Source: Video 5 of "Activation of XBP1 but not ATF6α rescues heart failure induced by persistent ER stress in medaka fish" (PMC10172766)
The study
The authors knock out AXER, which encodes an ATP/ADP exchanger in the ER membrane, to burden medaka with ER stress from fertilization. They examine how the fish develop, including the heart and circulation, and test whether constitutively active XBP1 or ATF6α changes the outcome.

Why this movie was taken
It belongs to a series filming the caudal vein above the yolk once a day from 5 to 9 days post-fertilization (dpf) in AXER +/+ and AXER −/− fish. This one is AXER +/+ (the unmutated control), at 9 dpf according to the order of the series; no age is printed in the frames. Single panel, colour video, with no fluorescent marker described; the methods describe a stereomicroscope with a camera. Moving red blood cells serve as the indicator of flow. The scale bar is 75 µm. About 30 frames; the frame interval is not given and no clock is printed.

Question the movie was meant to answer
What is the state of blood flow in the caudal vein above the yolk in a control fish at this age?

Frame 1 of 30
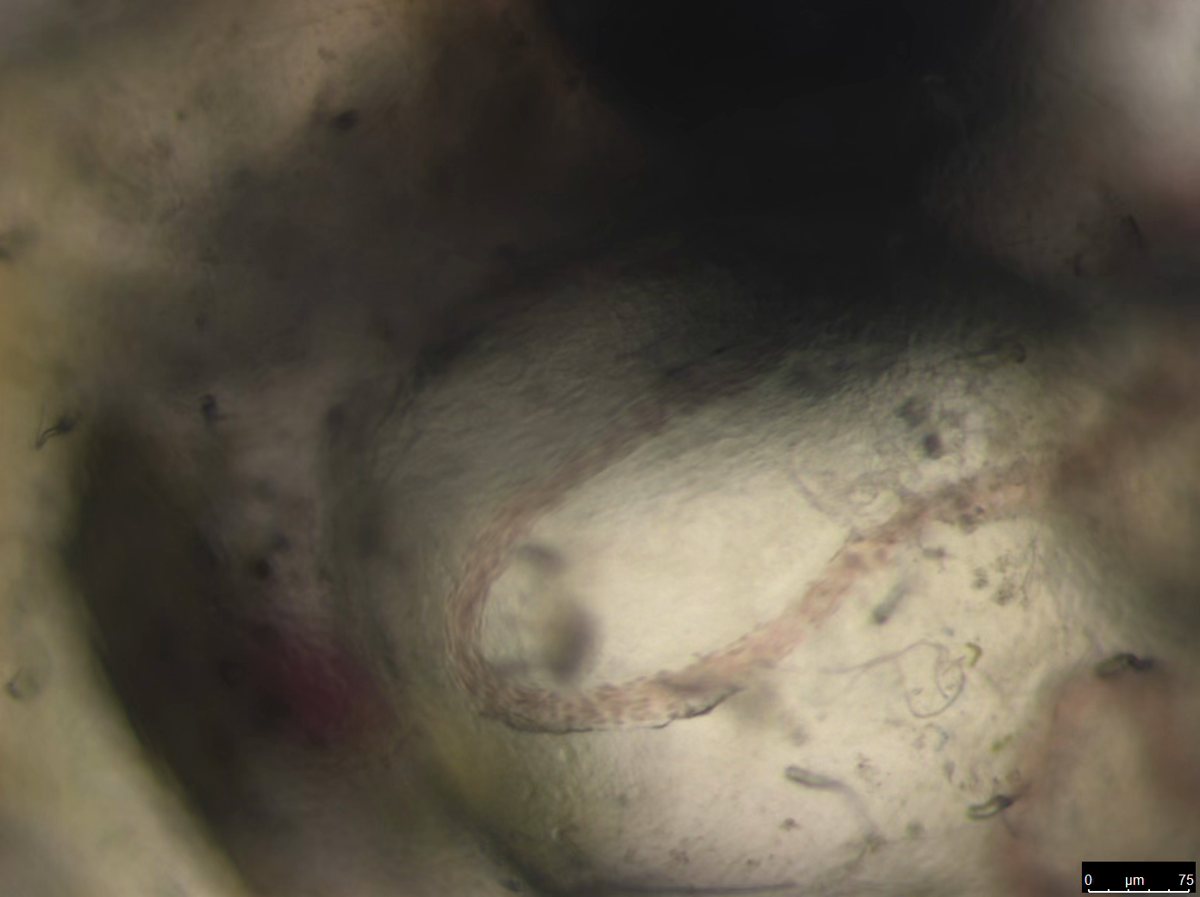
In this control medaka the vein crossing the yolk is an open tube densely packed with red blood cells, so it is at least well filled with blood. In medaka embryos, blood returning from the tail runs in this vein over the yolk surface to the venous end of the heart. The endothelial wall encloses nucleated, oval erythrocytes whose haemoglobin gives the contrast here, and steady return depends on a beating heart, an unobstructed vessel and enough circulating cells.

AXER exchanges cytosolic ATP for ADP from the ER, where chaperones such as BiP need ATP to fold proteins. Its loss burdens the ER, and the series asks whether circulation suffers. This fish has intact AXER, so it sets the normal reference.

The vein makes a tight turn over the yolk, keeps a fairly even calibre of roughly 25–30 µm, and shows no gap in its column of cells. Cells look granular along the lower limb but streaked lengthwise at the bend, which could be motion blur from flow or oval cells aligned with the vessel. The dark line along the outer wall is probably a melanophore process. One still cannot establish flow; the test is whether the cell pattern changes between frames while the wall stays put.

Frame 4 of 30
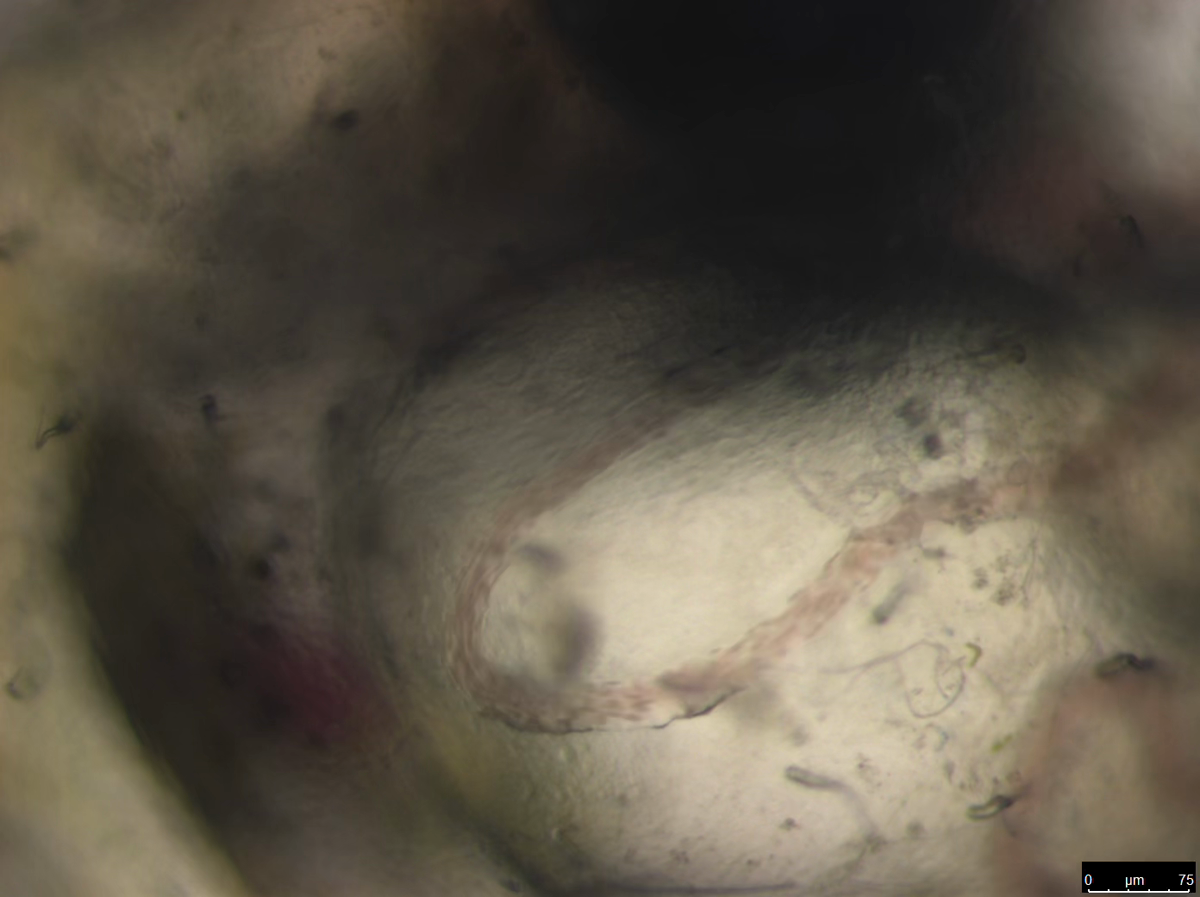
Blood is flowing through this control vein in one direction, from the arm beside the dark tissue, round the bend, past the dark process and on along the limb beyond it. The red-cell pattern shifts that way by about 30–38 µm in each frame, roughly one vessel width, while the wall, the dark process and the neighbouring pigment stay in place. The step shortens toward frame 4, so venous return is probably easing rather than stopping.

Erythrocytes in the lower limb, granular at first, are now drawn into lengthwise streaks. Because the cells are advancing less, not more, streaking is a poor sign of speed here, and packing, cell depth and alignment with the flow probably shape it. The cell column has also loosened, with paler, plasma-rich space between cells near the dark process, so the unbroken packing of the first frame was momentary. The vessel keeps its calibre, so cell spacing changed rather than the lumen.

A blurred region beyond the dark tissue gains haemoglobin colour, first in its middle and by frame 4 on the side nearest that tissue. It is possibly a blood-filled structure such as the heart filling, but its identity is uncertain.

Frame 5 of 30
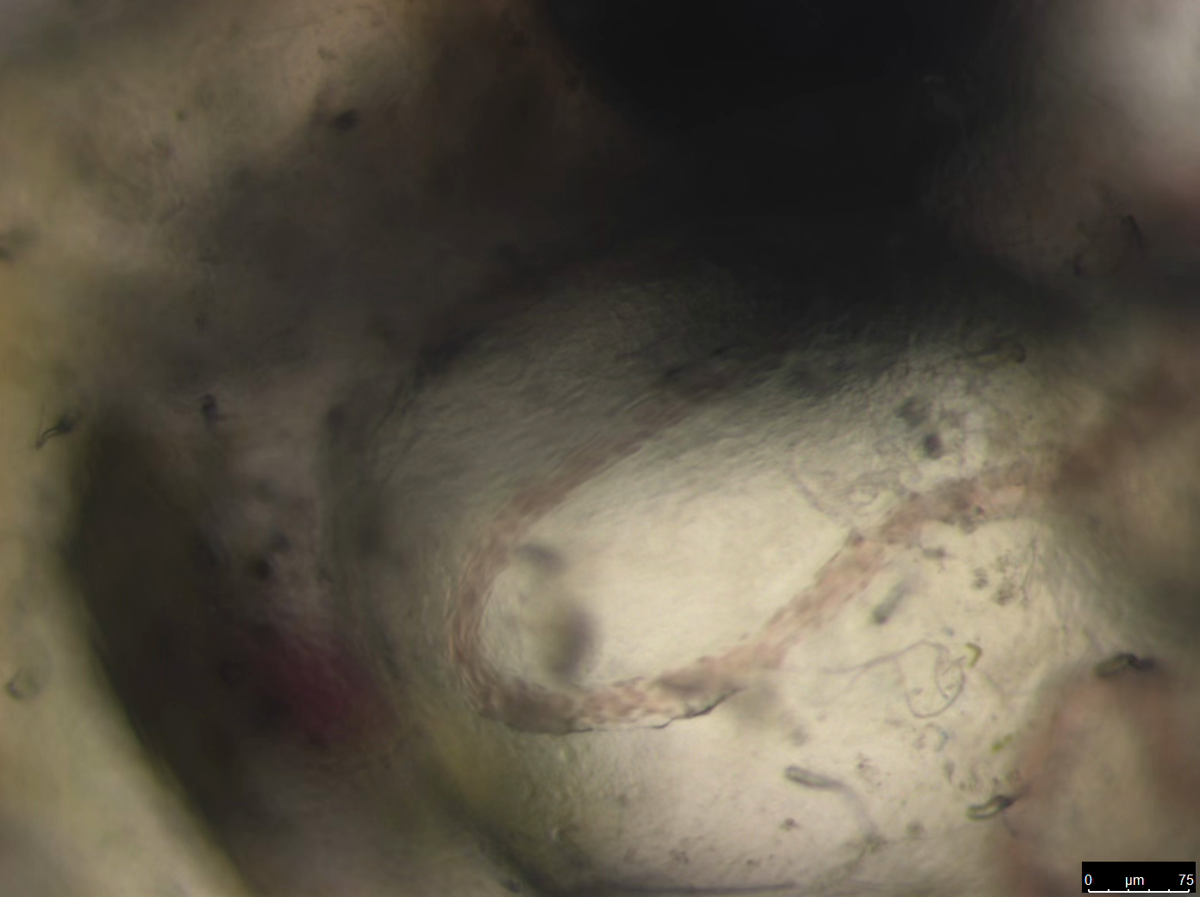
Blood keeps moving through the control vein in the same direction, and probably a little faster. Red cells advance about 36 µm into frame 5, against about 30 µm into the frame before, so a fresh set of erythrocytes occupies the lower limb. Cells have filled much of the plasma-rich space near the dark process, so that looser spacing was a passing unevenness in the column rather than a shortage of circulating cells. A thin pale margin remains between cells and process, perhaps a cell-poor plasma layer along the endothelium.

Erythrocytes at the lower bend, drawn into streaks a frame ago, look short and granular again although they are not moving more slowly, which again points to packing or depth rather than speed.

The deeper blood-filled structure loses haemoglobin colour beside the dark tissue in this same frame, after gaining it by frame 4. Blood has therefore probably left that side, as expected of a beating chamber or a pulsing vessel. One rise and fall cannot yet link it to venous speed.

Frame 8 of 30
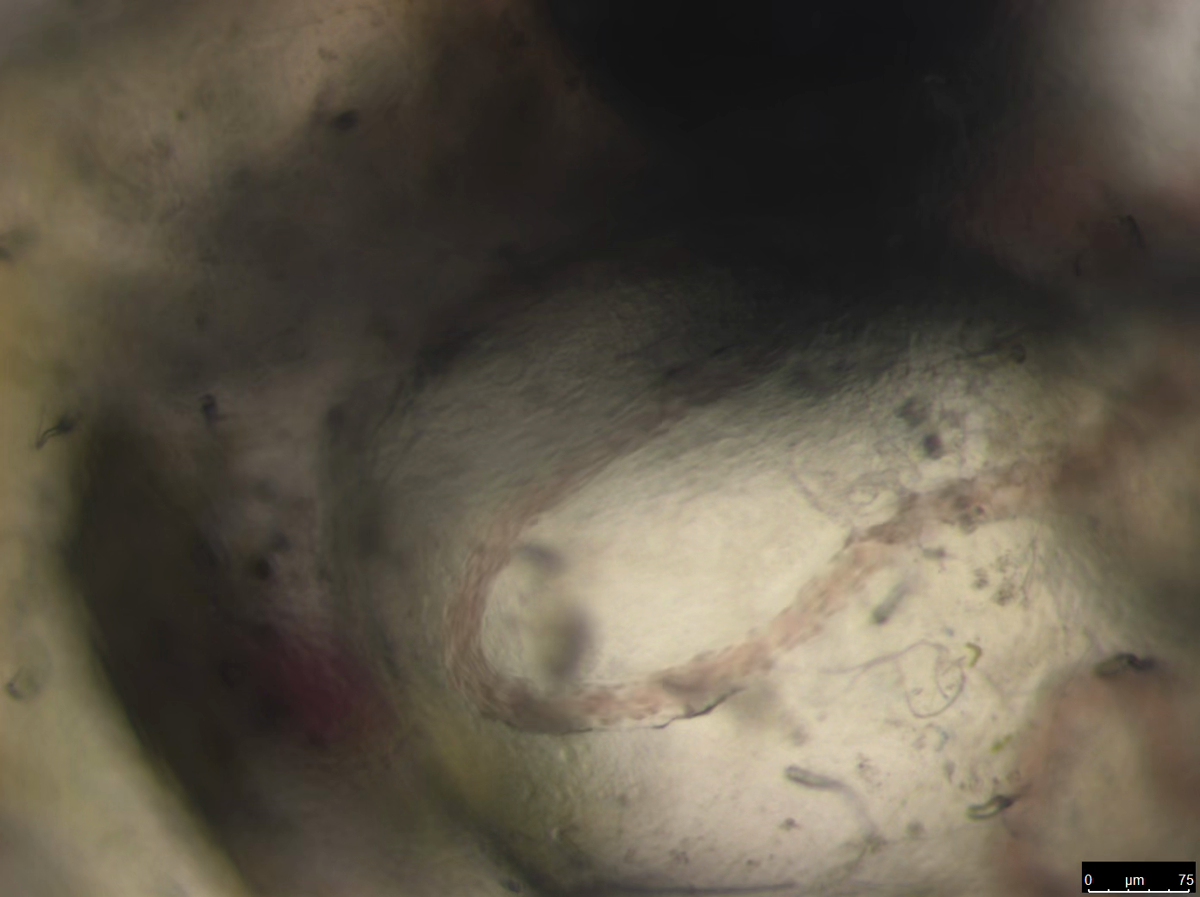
Venous return continues through the control vein but eases as the deeper blood-filled structure fills again. Red cells advance about 36 µm into frame 6, then only about 25–32 µm per frame through frame 8, in the same direction as before. The size of the shortest step is uncertain because few cell groups match well.

The deeper structure beyond the dark tissue turns grey-brown by frame 6. Haemoglobin colour then returns to its middle at frame 7 and to the side nearest the dark tissue at frame 8, while the pigment over it stays put. It made the same passage by frame 4, so its blood content probably rises and falls, as expected of a beating heart chamber or a pulsing vessel nearby. Two fillings do not establish a rate, especially without a frame interval. The venous step also shortened as the structure filled at frame 4, so filling may go with slower return, but two cases are few.

Erythrocytes at the lower bend are smeared lengthwise again although the cells are advancing less. The vein keeps its calibre and stays well supplied with red cells, with no sign of stasis.

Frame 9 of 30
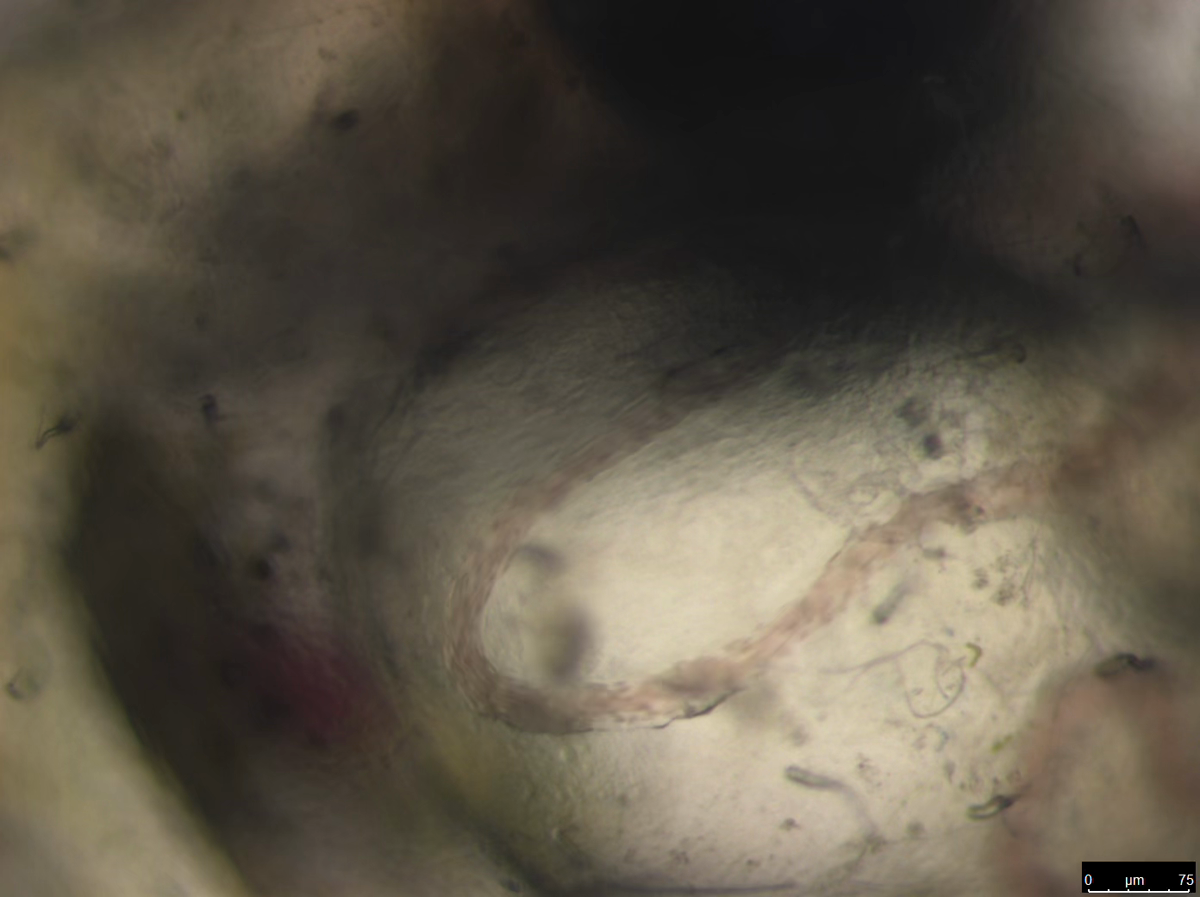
The deeper blood-filled structure gives up much of its blood within a single frame: haemoglobin colour beside the dark tissue fades to grey-brown, while the pigment processes lying over it stay put. This loss, after the earlier fillings, strengthens the case for a contracting heart chamber, although a pulsing vessel nearby remains possible.

Red cells in the vein advance about 35 µm into this frame, slightly more than while the structure was filling. Return also quickened a little when the structure lost blood at frame 5. If it is a ventricle, the atrium could be filling as it contracts and drawing blood from the vein, but that is a guess.

A pale, probably plasma-rich margin has reopened between the cells and the dark process. The cell stream narrows there without visible movement of the vessel wall, so local cell distribution again varies within an open vein.

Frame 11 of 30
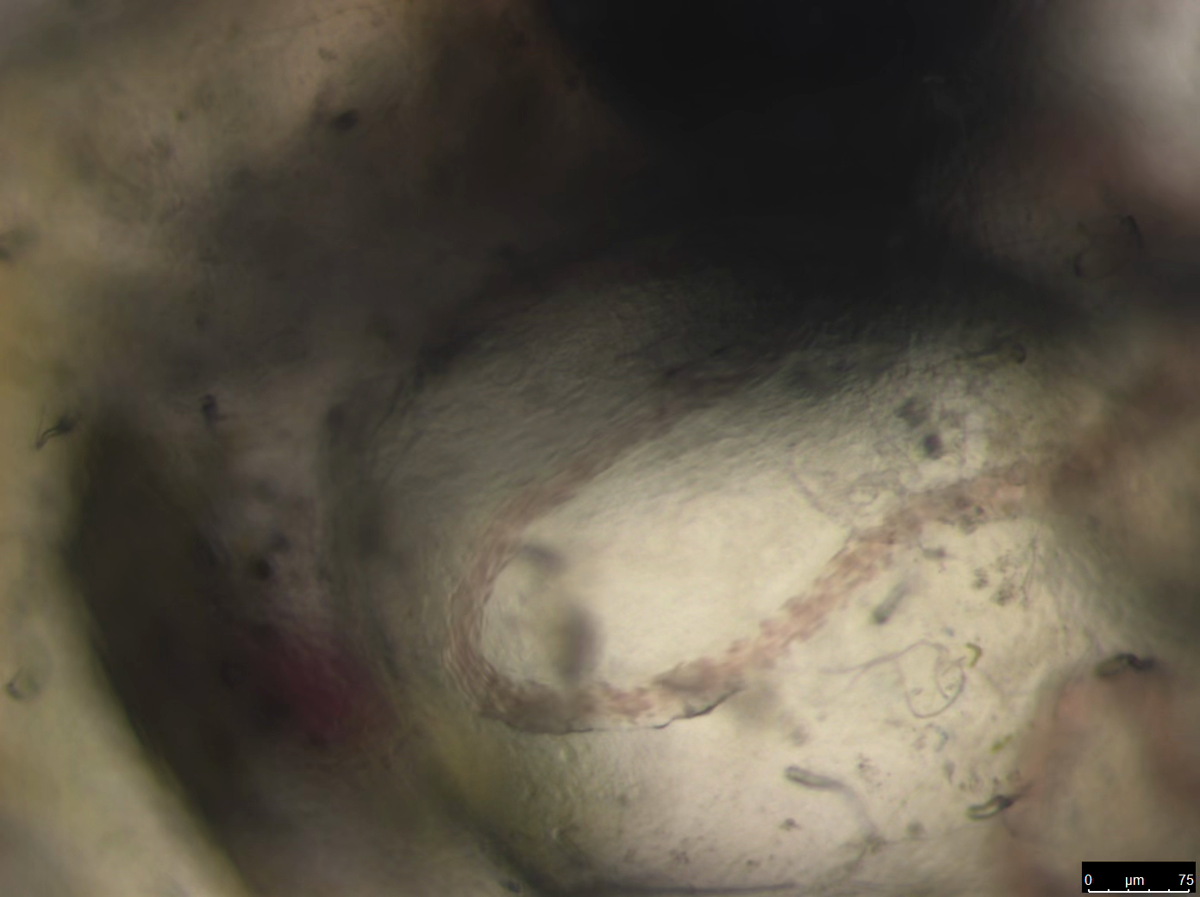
Venous return quickens and then eases in this interval, while blood begins to refill the deeper structure beyond the dark tissue. Red cells advance about 42 µm into frame 10 but only about 34 µm into frame 11, in the same direction. Erythrocytes beyond the dark process also change from smooth streaks to short, separate cells with ragged edges to the column. That change happens to match the slowing, but streaks have not followed cell speed in earlier frames. The vein keeps its calibre and the stationary pigment beside it stays sharp.

The deeper structure is palest beside the dark tissue at frame 10 and stays pale there. Its middle regains haemoglobin colour by frame 11, so blood seems to enter from farther away before it reaches the near side, as it did at frame 7. Return was fastest while the structure was emptiest and slows as it refills, as it also did before frames 4 and 8. If it is a ventricle, atrial contraction may briefly hold back venous return, but that remains a guess.

Plasma-rich gaps between cells are again visible, yet the pattern keeps advancing, so flow has eased rather than stopped.

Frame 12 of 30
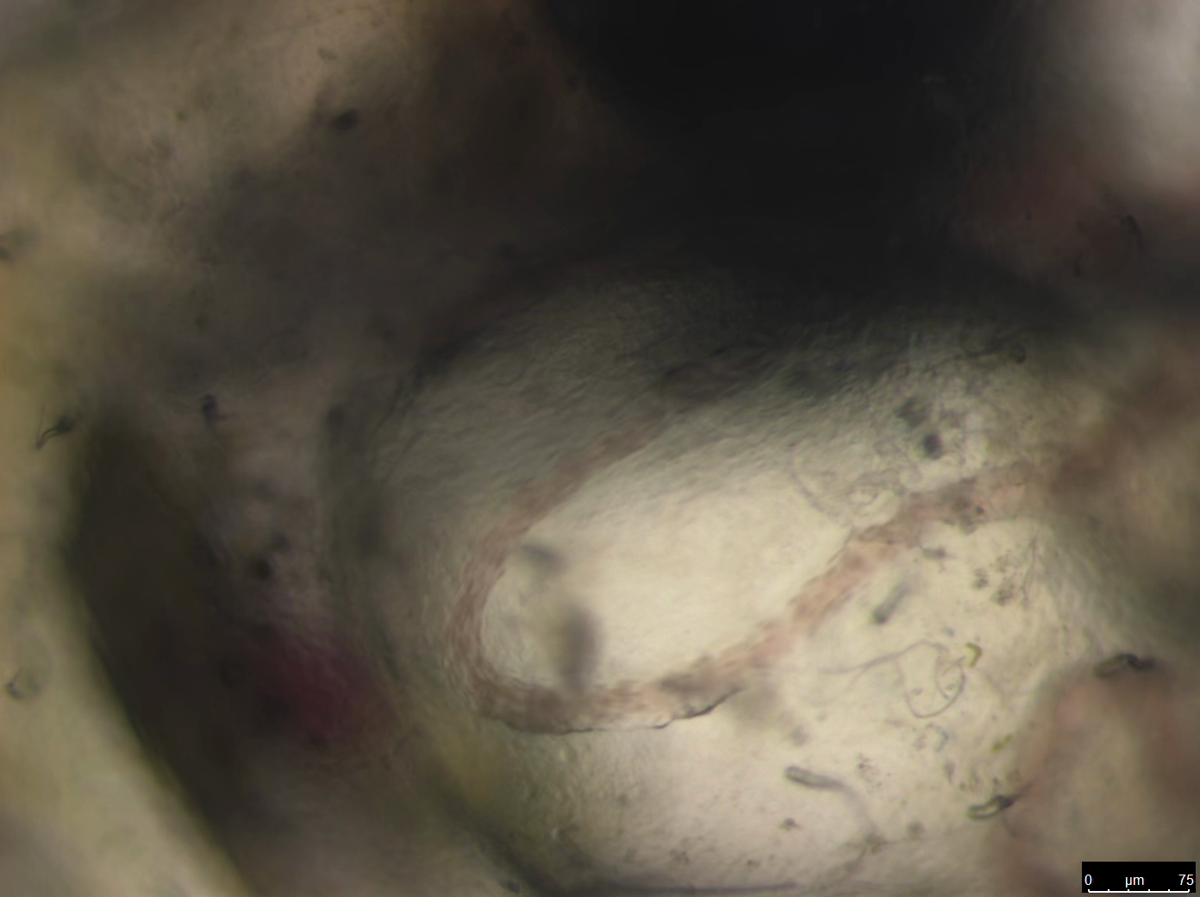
The deeper structure now fills on the side nearest the dark tissue, completing the refilling that began in its middle a frame ago. Haemoglobin colour there rises from pale to its fullest within one frame, while the pigment over it stays put. Blood, or a blood-filled wall, has therefore moved across the structure again, as it did by frame 8, which fits a heart chamber though a pulsing vessel is not excluded.

Venous return stays in its slower phase. Red cells advance about 34 µm, the same as in the frame before, and in the same direction. Erythrocytes beyond the dark process, short and separate a frame ago, are drawn into smooth streaks without moving faster, so their appearance probably changes with packing, depth or alignment. Slow return during filling now repeats what was seen before frames 4 and 8, which suggests that venous flow pulses with the structure. The vein stays open and keeps its calibre.

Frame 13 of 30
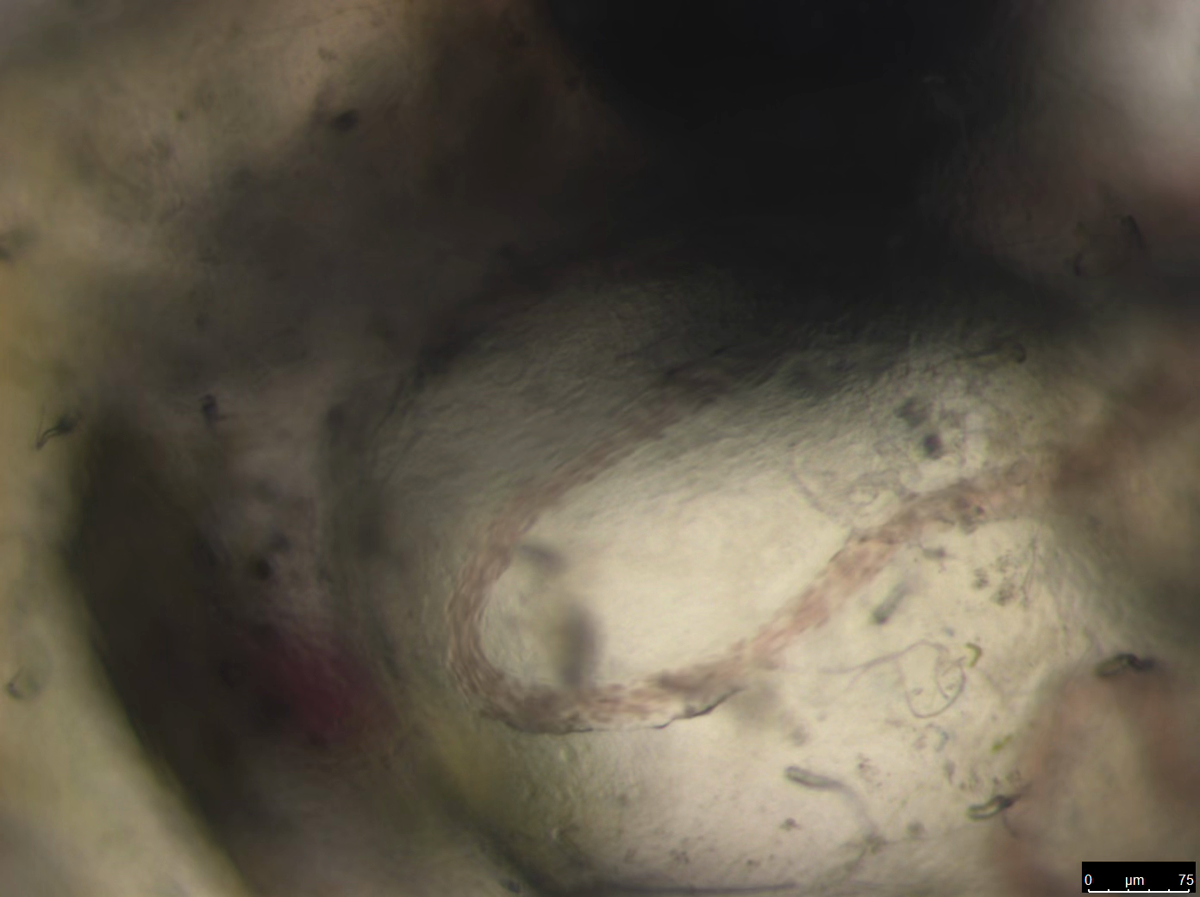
Venous return speeds up as the deeper structure loses blood. Red cells advance about 42 µm into this frame, against 34 µm into each of the two before, in both the bend and the limb beyond the dark process. Erythrocytes nevertheless look sharper, as lengthwise lines in the bend and short separate cells with plasma-rich gaps beyond it, so crisp cells do not mean slow cells here.

The deeper structure's haemoglobin colour fades beside the dark tissue and persists mainly toward its far side, while the pigment over it stays put. Blood shifting within or out of a contracting chamber would explain this emptying, which supports a heart chamber, though a nearby pulsing vessel is still possible.

Return also quickened with the emptyings that began at frames 5 and 9. A vein that delivers more blood as the chamber empties fits an atrium filling while a ventricle contracts, but the chamber is unidentified, and this is the likeliest reading rather than something seen.

